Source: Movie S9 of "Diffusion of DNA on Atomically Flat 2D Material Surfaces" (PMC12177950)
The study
The authors combine single-molecule fluorescence microscopy with computer simulations to characterise how individual single-stranded DNA (ssDNA) molecules interact with the surface of hexagonal boron nitride (hBN), a layered crystal exfoliated onto a glass coverslip under buffer. There are no cells.

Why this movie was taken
It looks at a narrow, elongated hBN ribbon extending from a larger region of the crystal. The DNA is a synthetic 16-nucleotide poly-T strand carrying one Cy3 dye; bright spots are Cy3 fluorescence (532 nm widefield epifluorescence, greyscale, EMCCD camera). The hBN itself is not labelled. The paper describes the flake as a large reservoir (top), a y-junction branch (middle) and a narrow channel (bottom); that this layout applies to this view is inferred from the matching shape. Single panel. The camera frame time was 100 ms; the printed clock runs from 00:00 to 01:39, apparently min:s, so movie frames are about 0.33 s apart on that clock. No oxygen scavenger or photostabiliser was used. Scale bar 10 µm.

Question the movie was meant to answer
Where are the labelled DNA molecules on the ribbon-shaped flake, and how do their positions behave over time?

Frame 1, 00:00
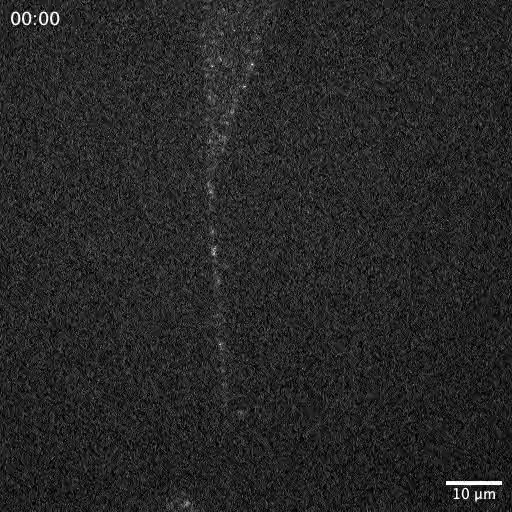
The system is short single-stranded DNA held at the interface between buffer and an hBN crystal. Each 16-nucleotide poly-T strand has a flexible, negatively charged backbone, bases that can lie against the crystal, and one Cy3 that reports its position. In simulations of ssDNA on hBN and graphene, van der Waals contact and base stacking hold strands on the surface while still letting them diffuse [PMC6787186]; real crystals also have defects and step edges where strands might lodge. The movie asks whether strands on this ribbon stay put, wander, or are guided by its shape.

At the start, DNA is already adsorbed, and its Cy3 traces the unlabelled flake: signal fills a wedge-shaped reservoir, narrows to a neck, and continues as a broken file of spots along a channel of roughly 45 µm. The surrounding glass holds little detectable DNA, so strands evidently favour the crystal. Several bright spots lie along the reservoir's slanting margin, which hints at edge binding, though the interior also carries spots and diffuse signal. The brighter clumps in the channel could be several neighbouring strands, or one strand that moved during the exposure. Gaps may be empty surface or strands with dark or bleached Cy3. One frame cannot separate mobile from pinned molecules.

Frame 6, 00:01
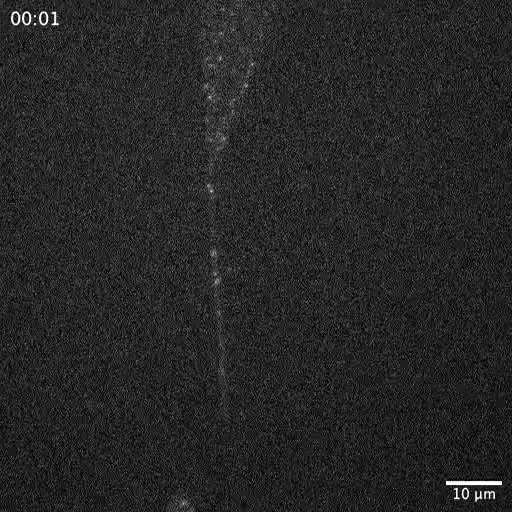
The strands divide between bright, localised states and a fainter, spread-out signal, while the flake's overall DNA pattern holds. Along the channel, Cy3 stays at the same few places: a close pair 4-5 µm below the neck and a mid-channel site about 16 µm below it persist with changing brightness, a site about 5 µm beyond that stays lit and brightens, and one near 32 µm fades, recovers, then dims again by 00:01. None of this is enough to show a strand moving from one site to another.

Such recurrence probably marks defects or edge sites where strands pause or are replaced by others; Cy3 blinking on a pinned strand would look similar. The gaps carry a faint, nearly continuous line, which may be strands sliding fast enough to blur within 100 ms. Free dye is another candidate: in the study's own control movie of Cy3 without DNA, the flake glows as a mottled haze rather than as separate spots. These first frames are also slightly soft, so the line is weak evidence either way. In the reservoir, spots along the slanting margin recur while some interior ones rearrange, a hint of edge binding. No net flow along the channel is evident.

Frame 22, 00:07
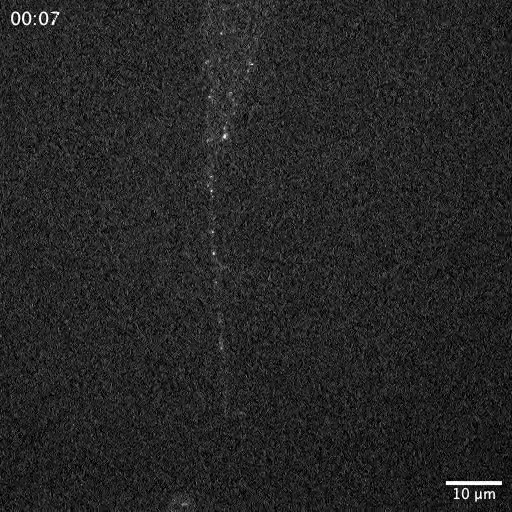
The DNA is now mostly seen at a small set of holding sites, several staying occupied for seconds, while one strand near the neck stays lit but will not sit still. Where the reservoir's slanting margin runs down toward the neck, a Cy3 spot becomes distinct by 00:02 and stays in place through 00:07 among the brightest. The pair 4-5 µm below the neck and the mid-channel site also persist. The site 5 µm beyond mid-channel holds too, dimming only around 00:06-00:07; the one near 32 µm stays occupied and is brightest around 00:06, and a site about 12 µm below the neck lights up then.

Fixed positions with fluctuating brightness fit pinning at edge steps or defects, where strands probably stay or are replaced by others; dye photophysics could also explain the changes. By contrast, a spot that appears by 00:04 about 2 µm below the neck shifts back and forth over several tenths of a micrometre between frames, more like a loosely held strand.

Faint Cy3 also marks a short side arm that leaves the channel about 17 µm below the neck. This is probably the flake's y-junction, and strands can bind there as well.

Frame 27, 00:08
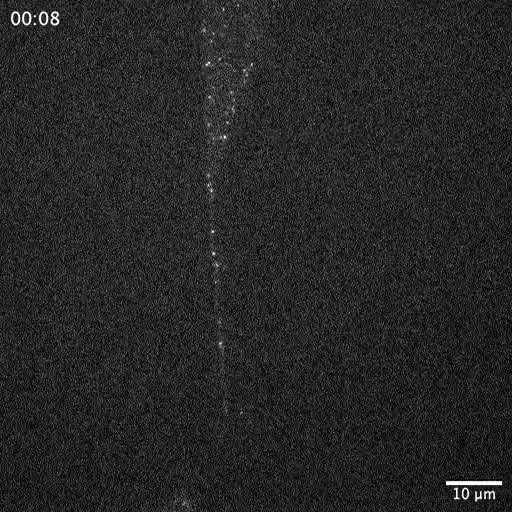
The DNA is turning over at some sites in fractions of a second while others hold. In the channel, the site 12 µm below the neck loses its Cy3 around 00:08 and regains it in the same place within about a second. At nearly the same time a new spot appears at the mouth of the side arm, about 2-3 µm below the mid-channel site, first as that site dims, then with both bright together. That overlap weakens the idea of one strand hopping between them, and the fixed site 5 µm below mid-channel stays lit as a third, separate spot. A strand newly captured from buffer, or one arriving unresolved from the side arm, would both fit. The spot near 32 µm also dims while another briefly appears about 4 µm farther down, then recovers; without a visible path, a jump, replacement and blinking remain possible.

Where the slanting margin nears the neck, a second spot resolves about 1 µm up the margin and then goes, consistent with more than one strand being held nearby. By 00:08 Cy3 spots line much of that margin, with others along the opposite side, so edges clearly hold DNA. The starting frame is slightly coarser, so the apparent gain in spots may not be new adsorption.

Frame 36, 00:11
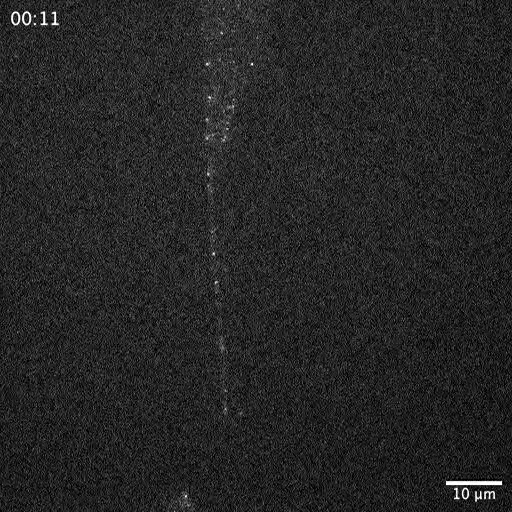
One DNA strand can now be watched moving along the channel. The spot at the side-arm mouth keeps its place into late 00:08, steps outward through intermediate positions at 00:09, and by 00:10 lingers about 2 µm from where it was, before disappearing. It never reaches the fixed site about 1.5 µm farther on, which stays lit as a separate spot throughout. Such a sequence over two to three seconds fits a strand diffusing on the ribbon and pausing at a weak site; traps lighting in turn could mimic it, and one excursion shows no directional flow. The strand near the neck likewise shifts between about 1.5 and 2.5 µm below it without being lost.

The bright site where the slanting margin nears the neck holds to 00:10, then drops abruptly to a weak cluster. Soon after, Cy3 appears on the opposite margin about 3 µm away, but no strand is followed across, so unbinding, bleaching and independent capture remain possible. A site higher on that opposite margin, dimly lit from the start, brightens and holds, while the one high on the slanting margin persists. In these first ten seconds spots are about one and a half times as dense along the slanting margin as in the interior, a modest case for edge binding. By 00:11 Cy3 also lights the channel's lower end.

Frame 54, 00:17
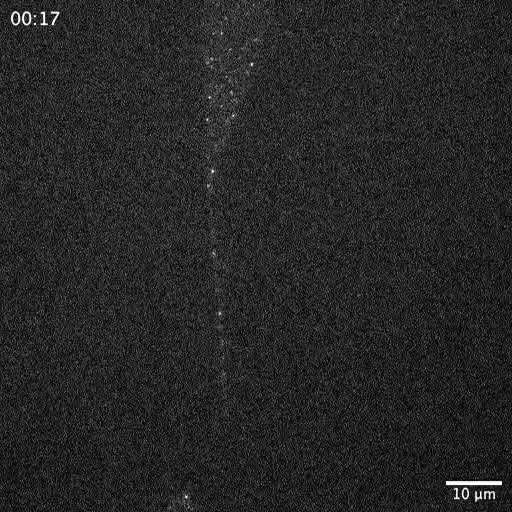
DNA is moving through the neck, and one trap there fills and starts a long hold. Spots loosen from the weak cluster on the slanting margin, and one shifts obliquely toward the neck by about 2.5 µm between 00:12 and 00:14, a plausible slide from reservoir to channel. Just beyond the neck, the restless strand ranges over about 2 µm. At 00:15 a very bright spot lights about 1 µm below the neck while this strand is still visible beside it; the spot goes dark for two frames near 00:16, then returns by 00:17 as the restless strand disappears. The trap may have caught it, but the first lighting must have had another source, such as a second strand.

The mid-channel site holds throughout. The site 5 µm beyond it flares near 00:15 and is lost by 00:17; Cy3 then appears about 6 µm farther down, but no strand is seen travelling there.

Higher up, one slanting-margin site and two opposite remain occupied, and several interior spots have also kept fixed positions since the first seconds. Long holds are therefore not confined to the boundaries, so interior defects probably trap strands too. No net flow is evident.

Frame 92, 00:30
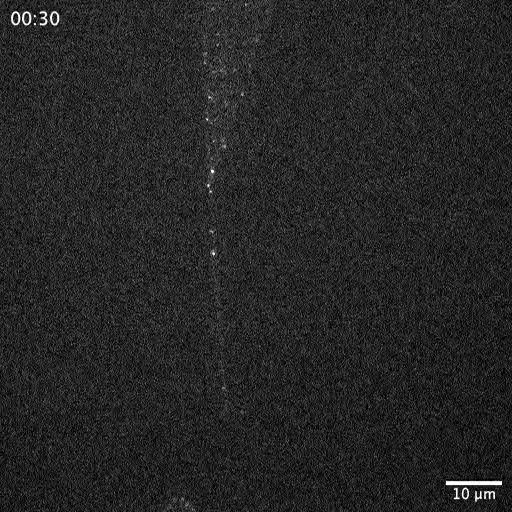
The DNA now divides between lasting traps and strands that visibly wander between them. The trap 1 µm below the neck stays bright in every frame to 00:30. The pair 4-5 µm below the neck and the mid-channel site, all lit since the start, also hold, with only brief dips. These are probably defects or edge steps. The camera signal at the neck trap is saturated, so one strand and several cannot be told apart there.

Between 00:22 and 00:27 a strand wanders over about 1 µm some 9-10 µm below the neck, and by 00:28 Cy3 occupies the known site at 12 µm. Near 00:26 a spot appears at the base of the side arm, moves into the channel within two seconds, and by 00:28 stops about 1 µm below the mid-channel site, after which only that site's spot is seen. This is the clearest sign yet that strands slide along this crystal's ribbons and that the side arm communicates with the channel. The lower stop lit at 00:17 empties by 00:19.

On the slanting margin, a high site that had been steadily lit since the start switches off at 00:23, while two sites opposite persist, so edge binding alone does not explain the long holds; local edge structure probably matters.

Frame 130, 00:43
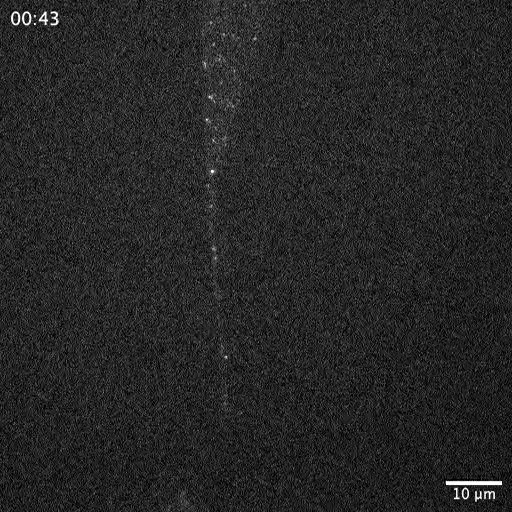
A DNA strand leaves the long-occupied mid-channel trap and roams the channel, the clearest mobile episode so far. At 00:30 that trap's Cy3 is bright in its usual place; a frame later the spot lies about 1 µm nearer the neck. It reaches nearly 2 µm nearer by 00:32-00:34, returns, passes more than 1 µm beyond its start by 00:40, and comes back by 00:42. The spread is about 3 µm in twelve seconds, with an apparent diffusion coefficient of roughly 0.3 µm²/s and no preferred direction. By 00:43 two spots lie there together, so a second strand has joined, and some of the earlier path could be exchange.

A second spot, first seen about 8.5 µm below the neck at 00:35, drifts nearly 4 µm toward the neck by 00:42, briefly reaching the lower place of the pair, which had emptied at 00:39. The upper member of the pair and the neck trap hold throughout. Since pristine hBN in water showed no visible emission in other work [PMC10533396], durable spots are more likely bound DNA than crystal emitters, though that is not excluded.

Just inside the neck, Cy3 hovers between 00:31 and 00:35. On the slanting margin a spot slides about 2 µm down between 00:29 and 00:33; the two opposite sites persist.

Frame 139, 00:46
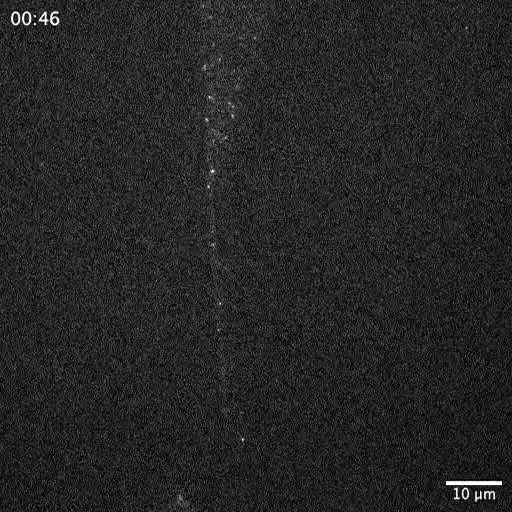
DNA near mid-channel keeps shifting, while the traps near the neck hold. The two spots lit together at 00:43 last to 00:44; then a faint line and a single weak spot remain, which moves about 1-2 µm toward the neck by 00:46, probably the same loosely held strand. The strand higher in the channel also approaches the neck again, by about 2 µm up to 00:44, and is then lost. Because the spot 1 µm below the neck stays sharp at the same moments, defocus does not explain the faint line; strands sliding fast enough to blur, or free dye, remain possible. By 00:46 Cy3 marks two stops about 25 and 29 µm below the neck, with no path linking them to the others.

The trap about 4 µm below the neck has never emptied, so it belongs with the lasting sites. Opposite the slanting margin, a higher site flares and dims while the two lower sites persist. Two adjacent slanting-margin sites relight within about two seconds, so that edge also has reusable traps.

Cy3 also appears beyond the channel's end and far from the flake, probably occasional binding to glass.

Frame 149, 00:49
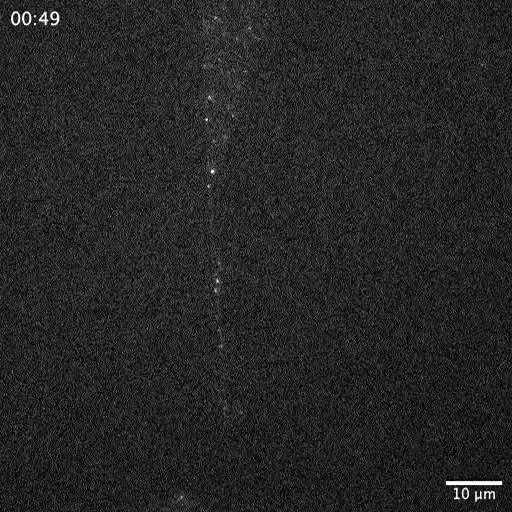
DNA in the lower channel occupies two neighbouring traps at once, and a strand leaves one of them toward the neck. A site about 25 µm below the neck is lit through nearly all of the interval to 00:48. A second, about 22 µm below it, lights brightly at 00:46 and holds to about 00:48, and in two of those frames both are lit together. That overlap argues against one strand hopping back and forth and favours at least two strands. When the nearer site goes dark, a spot appears within a frame about 1 µm nearer the neck and shifts to 1.5 µm by 00:49, which fits the bright strand escaping and sliding. By 00:49 the emptied site is lit again, more dimly, and the farther one is dark; recapture of the second strand or a new arrival would both fit. The weak mid-channel spot empties almost at once.

The neck trap stays lit. At 00:48 a satellite appears within 1 µm on its reservoir side, then goes by 00:49; strands probably pass close to that trap, though no crossing is seen.

Opposite the slanting margin, the two lower sites hold while slanting-margin spots thin out. The spot beyond the channel's end vanishes by 00:47, consistent with brief glass binding.

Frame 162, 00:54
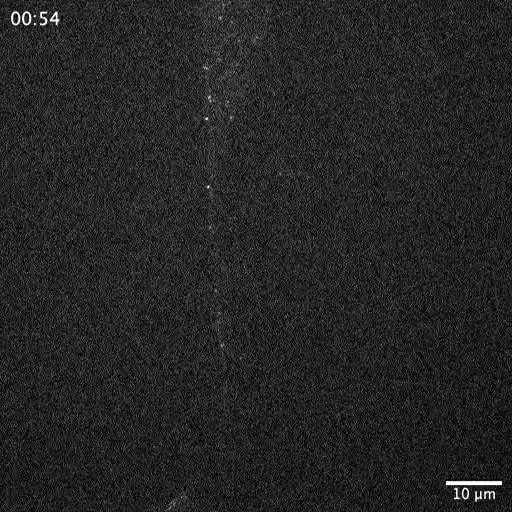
The channel's brightest occupant is lost: the trap 1 µm below the neck, lit since about 00:17, is bright at 00:51, drops to half within one frame at 00:52, and stays dark to 00:54. The trap about 4 µm below the neck, lit even longer, since the start, stays on, so defocus does not explain the loss. Disappearance within two frames fits one long-held strand unbinding or bleaching, although saturation of the spot could have hidden earlier steps. An hBN emitter switching off is possible but less likely, since pristine hBN in water did not fluoresce in related work [PMC10533396]. No transfer to a neighbouring trap is seen.

Lower down, the strand that left the 22 µm site keeps sliding toward the neck, another 1 µm or so by 00:51, giving a path of about 2-3 µm in four seconds, and is lost at 00:52. The dimmer occupant left at that site holds its position throughout, a pinned strand beside a mobile one. Cy3 also lights the side-arm mouth near 00:50-00:52. Farther out, two stops about 6 µm apart light in turn, with no path between them.

The two lower sites opposite the slanting margin still hold. Cy3 recurs in a patch well beyond the channel, the apex of what is probably a separate hBN fragment.

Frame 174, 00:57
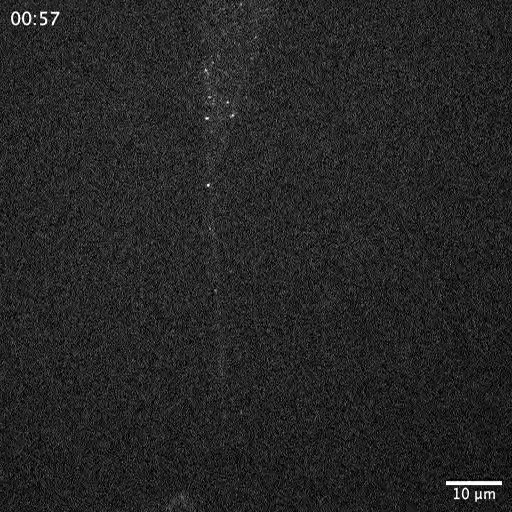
DNA now lingers most at the reservoir's lower edges and in two channel traps, while other channel strands stop only briefly. The trap 1 µm below the neck stays dark to 00:57, which makes a brief blink unlikely but leaves unbinding and bleaching open. The trap about 4 µm below the neck stays lit, apart from one dark frame at 00:57 followed by full recovery in place, which looks like a dye blink rather than exchange. These nearby sites evidently lose and regain signal independently.

On the slanting margin, the lowest of the lit sites fades, then strengthens from 00:56, while a spot about 2-3 µm higher and slightly inward becomes distinct. Both are lit together at 00:57, which suggests at least two strands. Opposite, the lowest site holds and the paired signal above it weakens slightly.

At the 22 µm trap, Cy3 smears and dims late in 00:54, then sharpens by 00:55. Reservoir spots stayed sharp, so the strand may have loosened and been recaught, though its path is not resolved. Cy3 is also strung between stops near 27 and 32 µm at 00:54; the first then empties, and the second glimmers again until it is weak at 00:57. No net flow is evident.

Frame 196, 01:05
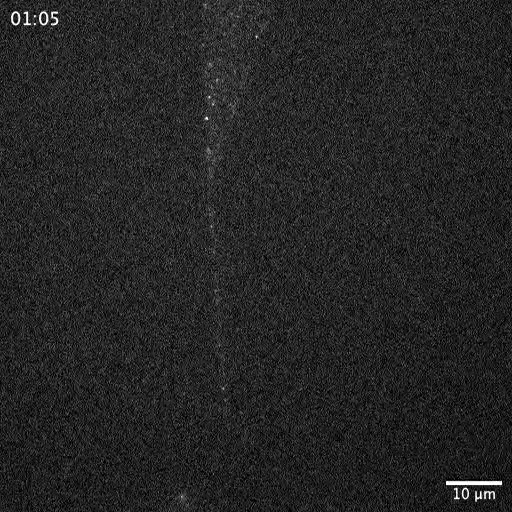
The longest-held channel strand leaves its trap while others roam the upper channel. The trap about 4 µm below the neck, lit since the start, goes dark at 00:59. About a second later a spot lies roughly 1.5 µm nearer the neck for three frames and then vanishes, which fits a strand that came loose, slid a short way and was lost. With the neighbour and the neck trap already empty, all the durable upper-channel traps are now unoccupied.

Another strand, first seen about 10 µm below the neck at 00:58, moves 2 µm toward the neck within two seconds, then wanders over about 2 µm to 01:05, while a fixed spot near 12 µm stays lit beside it. The 22 µm trap holds throughout, so the channel as a whole has not lost its long stops. The side arm carries Cy3 around 00:59-01:01. By 01:05 a spread-out patch lies about 3 µm inside the reservoir from the neck, while edge spots are sharp, so loosely held strands are plausible there.

On the opposite edge, the second-lowest site blinks off for about a second near 01:00 and the lowest dims for one frame at 01:01; each recovers in place, so they fluctuate independently. A stop about 40 µm down also lights by 01:05, with no path leading to it.

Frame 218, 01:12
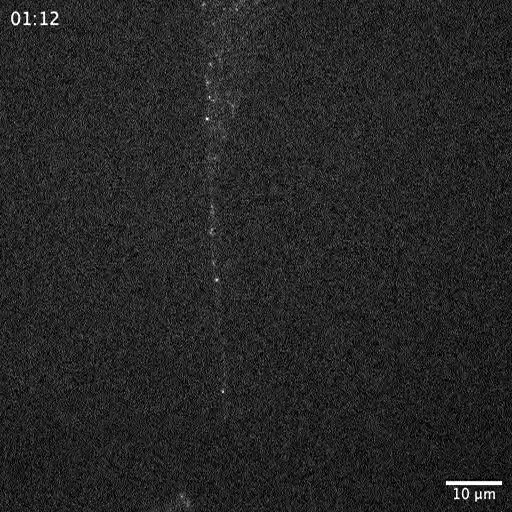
DNA in the channel combines fixed, side-by-side traps with one strand that keeps wandering. The patch inside the neck disperses by 01:06. From 01:07 to about 01:08 Cy3 appears within about 0.5 µm of the trap that emptied at 00:59, then goes: a brief refilling of it or of a close neighbour, though no strand is seen moving in.

About 12 µm below the neck, two spots roughly 1 µm apart are lit together in many frames and flare at 01:11, so this cluster is at least two closely spaced traps. Just above it, the wandering strand ranges between about 7 and 9 µm. Near 20 µm a bright spot lights at 01:08 and shifts about 1 µm toward the neck by 01:10, while the 22 µm trap remains lit; because both are seen at once, these are two occupants rather than one strand moving between two stops. Cy3 near the channel's tip at 01:08 moves about 1 µm inward by 01:10. A stop about 5 µm nearer the neck lights before it has gone, so that stop was filled by another strand.

The lowest opposite-edge site stays bright, while a slanting-margin spot lasts only about a second. One off-flake spot appears only at 01:07, consistent with brief glass binding.

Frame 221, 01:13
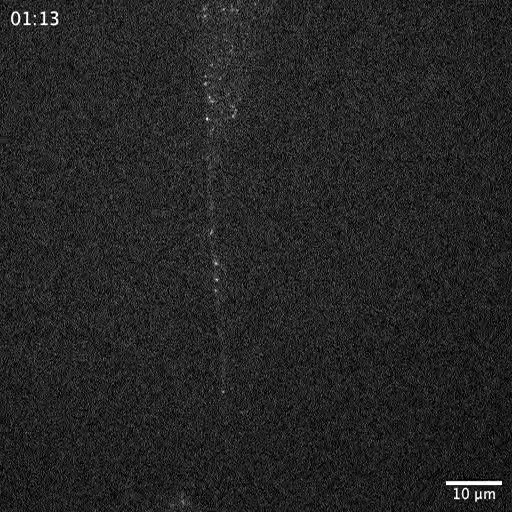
Over about one second the DNA in the middle-to-lower channel stays in the same neighbouring traps and mainly flickers. The trap near 20 µm below the neck flares at 01:12 and then dims, while the ones about 3 µm nearer the neck and 2 µm farther out, both already occupied in the preceding seconds, go faint and relight. All three are lit together at 01:13. Because neighbours shine at once and each returns to its own place, they are probably separate traps with separate strands, and the change looks more like blinking or loose holding than a strand spreading out or moving between them. One strand pausing at several traps during the exposure is now hard to support.

The wandering strand about 4-5 µm above the 12 µm cluster blinks out by 01:13, and the stop near 40 µm vanishes for a frame and returns in place, again consistent with blinking or rapid replacement. On the slanting margin, two sites nearly 2 µm apart light briefly, then blur into a weaker cluster. Opposite, the lowest site holds throughout, so edge retention remains strongly site-dependent.

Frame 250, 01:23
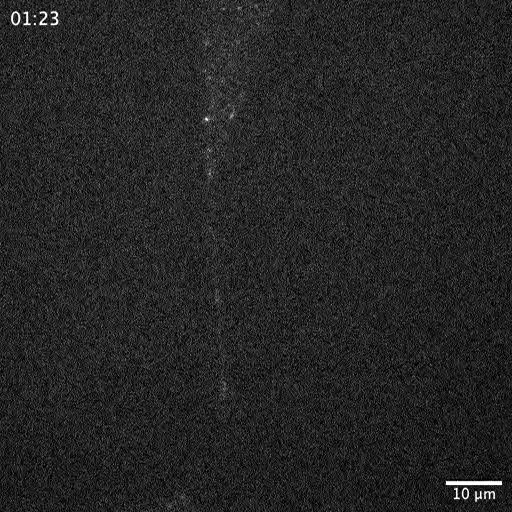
The channel loses its middle and lower DNA stops one after another, and Cy3 returns around the neck without any visible flow between them. Of the three neighbouring stops, the one nearest the neck empties by 01:14 as a spot appears about 2 µm farther out for two frames, possibly a short slide. The other two, near 20 and 22 µm, stay occupied and then vanish within a second of each other at 01:20. The wandering strand moves outward by about 2 µm from 01:13 and is lost at 01:16; the 12 µm cluster goes dark at 01:17. Unbinding, sliding away and bleaching all remain possible. The 40 µm stop stays lit and is brightest around 01:18-01:21.

At the neck, Cy3 is a haze at 01:15, a weak spot by 01:16, then a patch again. From 01:19 a stop forms about 3 µm inside the reservoir, and by 01:23 a second lights about 1.5 µm below the neck. This second stop lies about 0.6 µm from the long-dark bright trap, toward the opposite edge, so it is probably a different site and does not show that the old one can rebind DNA.

The lowest opposite-edge site stays sharp throughout, so blur near the channel's end at 01:23 probably reflects loosely held strands. The slanting-margin pair dims, then returns in place.

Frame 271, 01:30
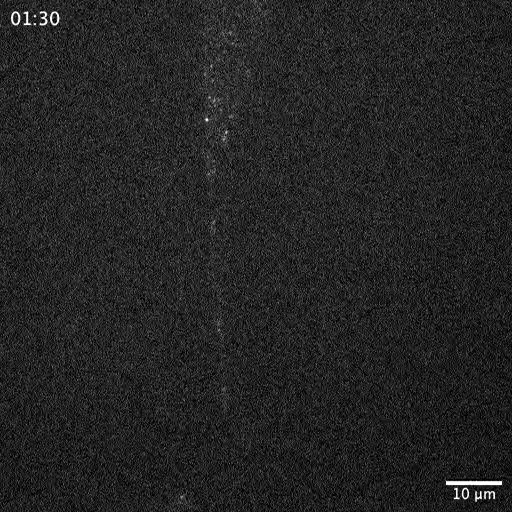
DNA is settling into a new stop at the neck, and one strand can be followed wandering in the upper channel. The stop about 1.5 µm below the neck fades at 01:24 and recovers by 01:25. At 01:26 a bright spot flares about 1 µm farther out for two frames, after which the stop is lit again in place, so a second strand or a brief excursion would both fit. Its position stays offset from the old bright trap.

From 01:24 a strand moves back and forth about 8-11 µm below the neck: it drifts outward over some 3 µm to 01:27, returns by 01:28, and moves outward again by 01:30, with intermediate positions in most frames. That is better explained by one diffusing strand than by two traps taking turns. It shows no net direction. Farther down, the 40 µm stop recurs and others light singly.

On the slanting margin, signal about 4 µm below the usual pair appears weakly at 01:26 and strengthens by 01:30 as the pair dims. Their overlap argues against one strand simply moving. The lowest opposite site holds throughout.

Off the flake, Cy3 holds one place for about four seconds to 01:28, so strands, or dye, can also lodge on glass or debris there.

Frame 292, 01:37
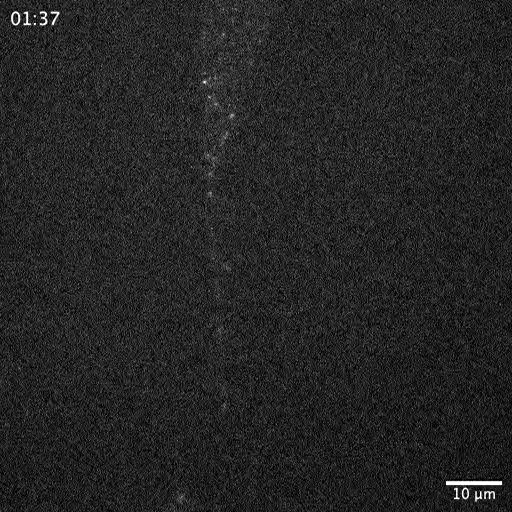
A DNA strand slides a long way toward the neck, while a long-held edge site fades out. The strand that had been wandering 9-10 µm below the neck moves about 5 µm inward through intermediate positions between 01:31 and 01:34, then stops about 5 µm below the neck and holds to 01:37. This is the longest path followed on the ribbon, and it leaves three stops roughly 3-4 µm apart around the neck. It fits diffusion followed by capture, and one run shows no directed flow.

The lowest opposite-edge site, lit since the start, dips to half brightness at 01:30, recovers, falls to half again at 01:33 and is dark by 01:34. Two levels, and an earlier stepwise brightening, suggest two strands or a dye with a dim state rather than one pinned strand. The next site up that edge stays lit throughout, so defocus is not the cause. A stop 6-7 µm above the lost site is bright from about 01:34. It overlaps with another 3 µm higher before that one goes, which argues against a hop between them.

By 01:36 spots line up obliquely across the reservoir, perhaps along an interior step edge. Signal on the glass at 01:31-01:32 appears at two places nearly 5 µm apart, consistent with weak, brief binding.

